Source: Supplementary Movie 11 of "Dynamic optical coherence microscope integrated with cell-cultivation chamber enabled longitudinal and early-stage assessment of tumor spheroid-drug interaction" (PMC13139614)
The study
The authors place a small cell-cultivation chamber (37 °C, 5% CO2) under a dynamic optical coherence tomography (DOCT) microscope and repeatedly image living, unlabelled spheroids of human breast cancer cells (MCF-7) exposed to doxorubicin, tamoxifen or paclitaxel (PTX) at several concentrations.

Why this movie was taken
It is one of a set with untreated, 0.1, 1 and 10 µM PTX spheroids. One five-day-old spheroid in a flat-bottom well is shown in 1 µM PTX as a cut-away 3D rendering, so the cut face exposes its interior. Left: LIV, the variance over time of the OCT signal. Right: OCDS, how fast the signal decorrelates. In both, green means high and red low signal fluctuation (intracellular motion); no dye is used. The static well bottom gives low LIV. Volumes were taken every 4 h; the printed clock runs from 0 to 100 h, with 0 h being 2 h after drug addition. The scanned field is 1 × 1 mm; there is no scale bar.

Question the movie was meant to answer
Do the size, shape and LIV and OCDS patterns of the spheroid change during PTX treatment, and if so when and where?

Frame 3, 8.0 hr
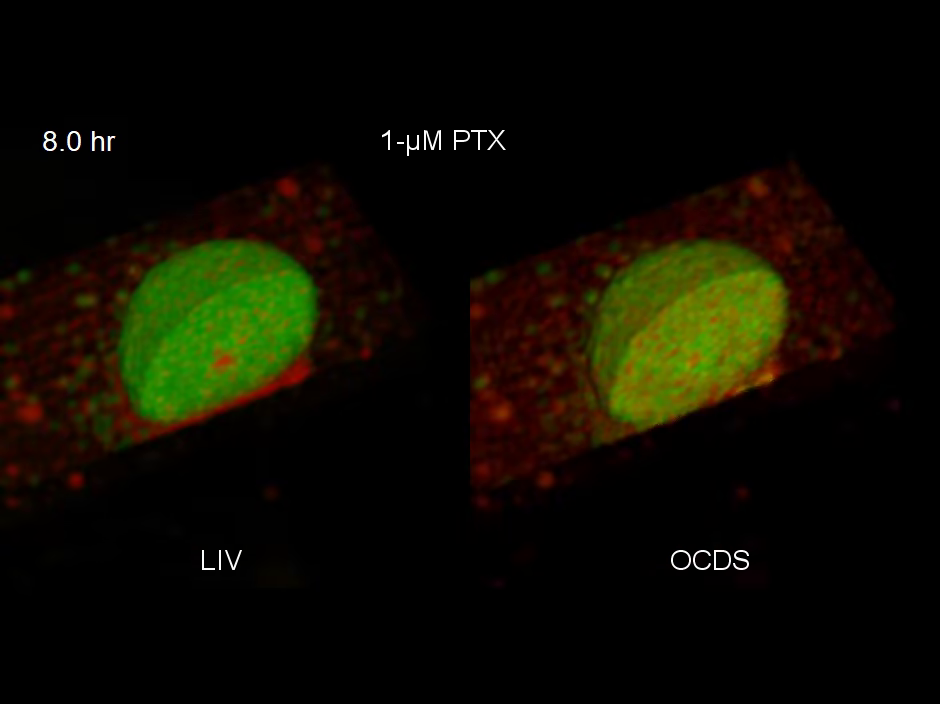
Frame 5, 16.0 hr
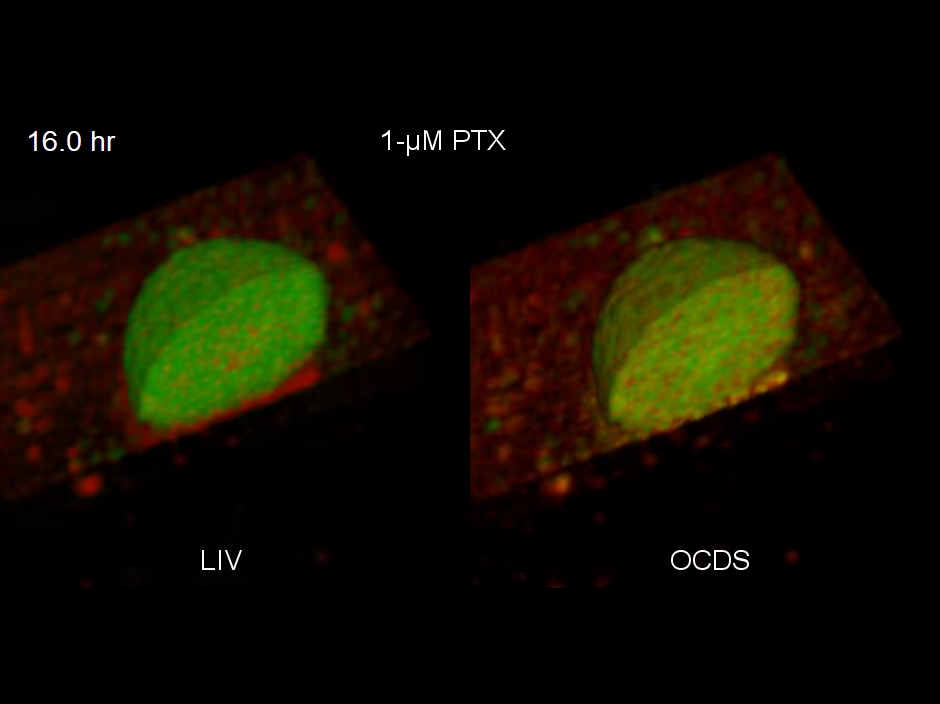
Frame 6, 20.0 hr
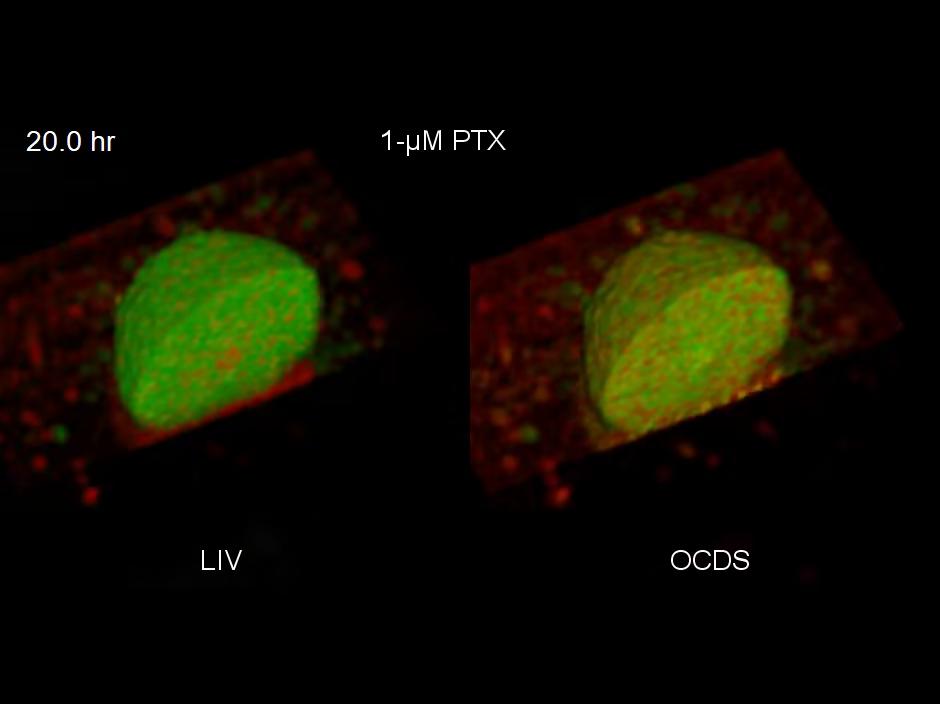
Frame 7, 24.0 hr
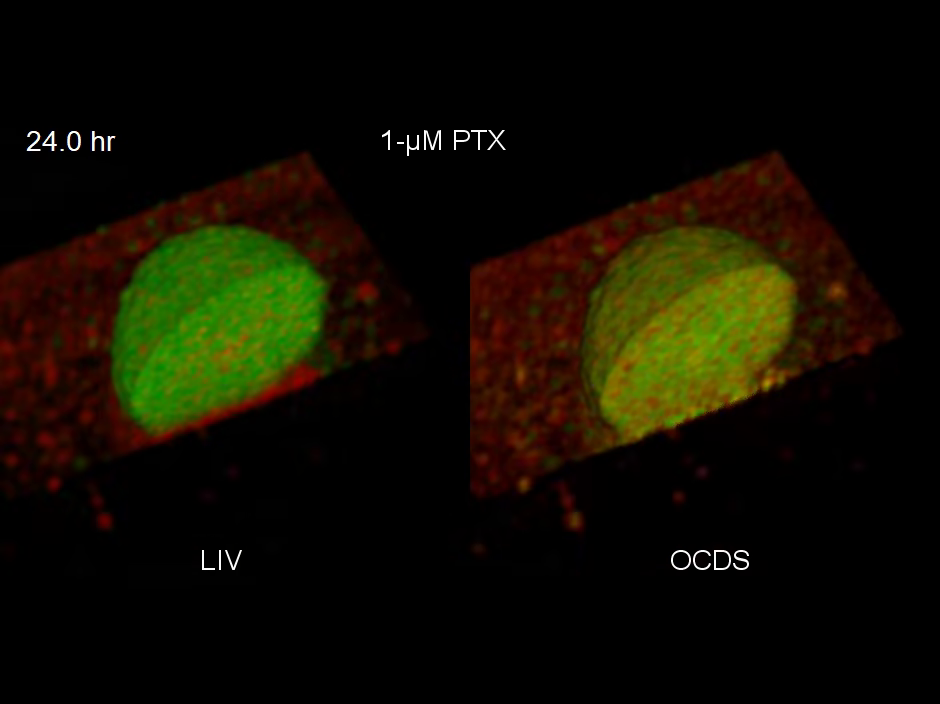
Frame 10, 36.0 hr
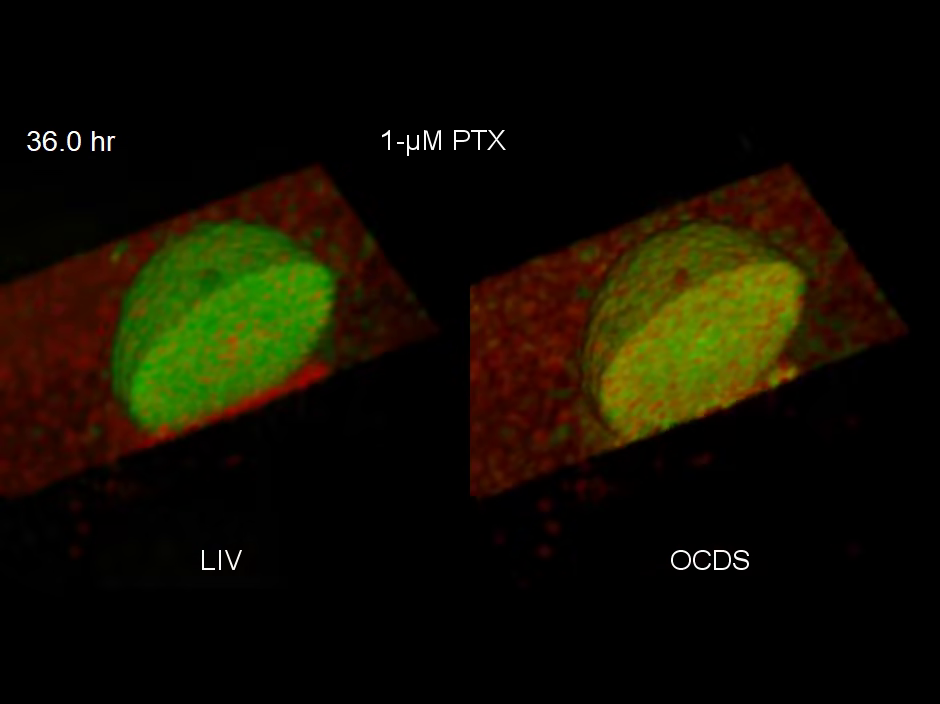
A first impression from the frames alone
Speed of intracellular motion falls at the margin about a day before its strength does. Frames: OCDS falls toward the margin from about 8-16 h and the contrast with the faster middle is strongest at 24-48 h. LIV near the margin stays as high as or higher than in the middle until about 44 h, and loses that excess by 52 h. The notes report no such OCDS difference in an untreated spheroid at 24 h. Established: paclitaxel stabilises microtubules in all cells, but kills mainly through mitosis. Inference: the early OCDS-only phase may report slowed microtubule-dependent transport in living interphase cells, and the later LIV loss may report arrest, loosening or death. This would make OCDS an early drug-engagement readout, separate from toxicity.

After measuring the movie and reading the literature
Paclitaxel dims one motion signal before another
In three of three measured breast-cancer spheroids given 1 or 10 µM paclitaxel, one label-free signal of internal motion fell in the outer layer within about a day while a second fell mainly after 36 hours, but a clear and lasting start at the margin was seen in only one.

No test here can name the mechanism: there are no organelle, mitosis or death markers, no Eg5 inhibitor and no unclipped LIV in shells. What follows is an order of two signals.

Dynamic OCT gives two views of movement inside living cells. LIV reports how strongly the echo fluctuates; OCDS how quickly it decorrelates over 0.2-1.2 s. The first reader saw OCDS fall at the margin of a paclitaxel-treated spheroid about a day before LIV.

In this movie that holds. Margin OCDS hue in 1 µM fell from 71 to 64 by 8-20 h and 58 by 24-36 h, while the middle stayed at 70-72. Margin LIV stayed at 95-97 through 36 h, then fell to 89 and 85, half-time 42 h. A comparison at equal height kept the gap.

Margin OCDS fell before margin LIV in 3 of 3 movies at 1-10 µM. In Study-1 10 µM, OCDS fell from 70 to 54 by 24-36 h and LIV had a half-time of 48 h. In Study-2 10 µM, OCDS fell from 67 to 57 while LIV was 94, then 83 by 48-60 h. The margin-first pattern is weaker: sustained in 1 of 3, transient in 1, absent in Study-2.

Several measurements count against a strong reading. Untreated margin OCDS also fell, by 5.7, without LIV falling, so part of the 12.9 fall may be ageing. At 0.1 µM the margin fall equalled control, yet the margin-middle gap shifted almost as much as at 1 µM. Whole-face LIV at 1 µM was below control by 24 h. LIV colours stop at 10 dB2, so early loss could be hidden. Fig. 8 means in Study-2 show LIV falling first. In Fig. 6 OCDS differs already at 0 h. An earlier study saw little at day 1.

LIV depends on the share of moving scatterers and OCDS on a velocity range. A changed timescale with little loss of moving material is plausible; "speed falls" is not shown, since motion too fast for the frame rate also gives low OCDS. Slowed transport and mitotic arrest both fit.

The authors already report the 12-h OCDS difference and propose impaired microtubule transport. PMC10505213 showed a low-OCDS rim at day 3, matching dead cells. Only the time order at the margin within single spheroids remains new. Fig. S7, with extra PTX spheroids, was not opened and is the first place to check.

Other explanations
Rivals can overlap.
1. LIV clipping or different metric sensitivity makes much of the lag (about 30%). For: display maximum 10 dB2 below most means; whole-face LIV already lower than control at 24 h. Against: the unclipped Study-1 mean LIV at 1 µM stays near control to about 30 h.
2. Motion faster, not slower (about 15%). OCDS also falls when decorrelation outruns the 204.8 ms frame interval. For: LIV stays high. Against: not expected of paclitaxel. Untested; aLIV/swiftness is given only for control and 0.1 µM at 100 h.
3. Mitotic arrest of proliferating margin cells (about 25%). For: dividing cells usually lie at the margin and 8-24 h allows arrest. Against: volume growth diverges only near 40 h. Untested.
4. Depth, brightness or edge artefact (about 10%). For: the 0.1 µM gap shifts by 9 units. Against: depth-matched gap and similar brightness; control gap moves under 1.
5. Normal spheroid ageing (about 15% as main cause). For: control margin OCDS falls 5.7 by 24-36 h without LIV falling, a smaller version of the same order. Against: the 1 and 10 µM falls are 2-3 times larger.

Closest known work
PMC13139614 (source; passages, figures and supplement opened as listed): same data; early whole-spheroid OCDS change and transport hypothesis reported; radial order not found.
PMC10505213 (nearest earlier paper; opened by keyword passages): MCF-7 spheroids, 0.1-10 µM PTX, days 1, 3, 6. At day 3, 1 µM, OCDS shows low-high-low zones while LIV shows two; dead cells lie at periphery and centre. Same: drug, cells, OCDS/LIV mismatch, low-OCDS rim. Differs: separate spheroids per time; day 1 similar to control; rim matched death.
PMC10858208 (not opened; abstract opening only): same group, PTX/TAM/DOX.
PMC7506185 (not opened; abstract opening only): voxel maps of Doppler spectra in drug-treated spheroids.
Left as new: only the time order at the margin within single spheroids (OCDS before LIV), 3 of 3 movies at 1-10 µM, with sustained margin-first contrast in 1.

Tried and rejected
Free ellipse fitting of the cut face drifted outward and was discarded; watershed replaced it. OCDS half-times at 1 µM were too poorly constrained to use alone; at 10 µM they were 10 h (5-12) for OCDS and 48 h (41-55) for LIV margin. Study-2 outlines are loose, so ring/middle contrast there carries little weight for or against. The hue histogram did not itself show clipping (2-11% of pixels above 105 for control and 1 µM; 1-11% over all checked); colour bar and plotted means did. True dB2 values cannot be recovered from the movie. A search for OCDS velocity simulations found no dedicated paper. My earlier statement that the margin contrast is small at 0.1 µM was wrong and is withdrawn.

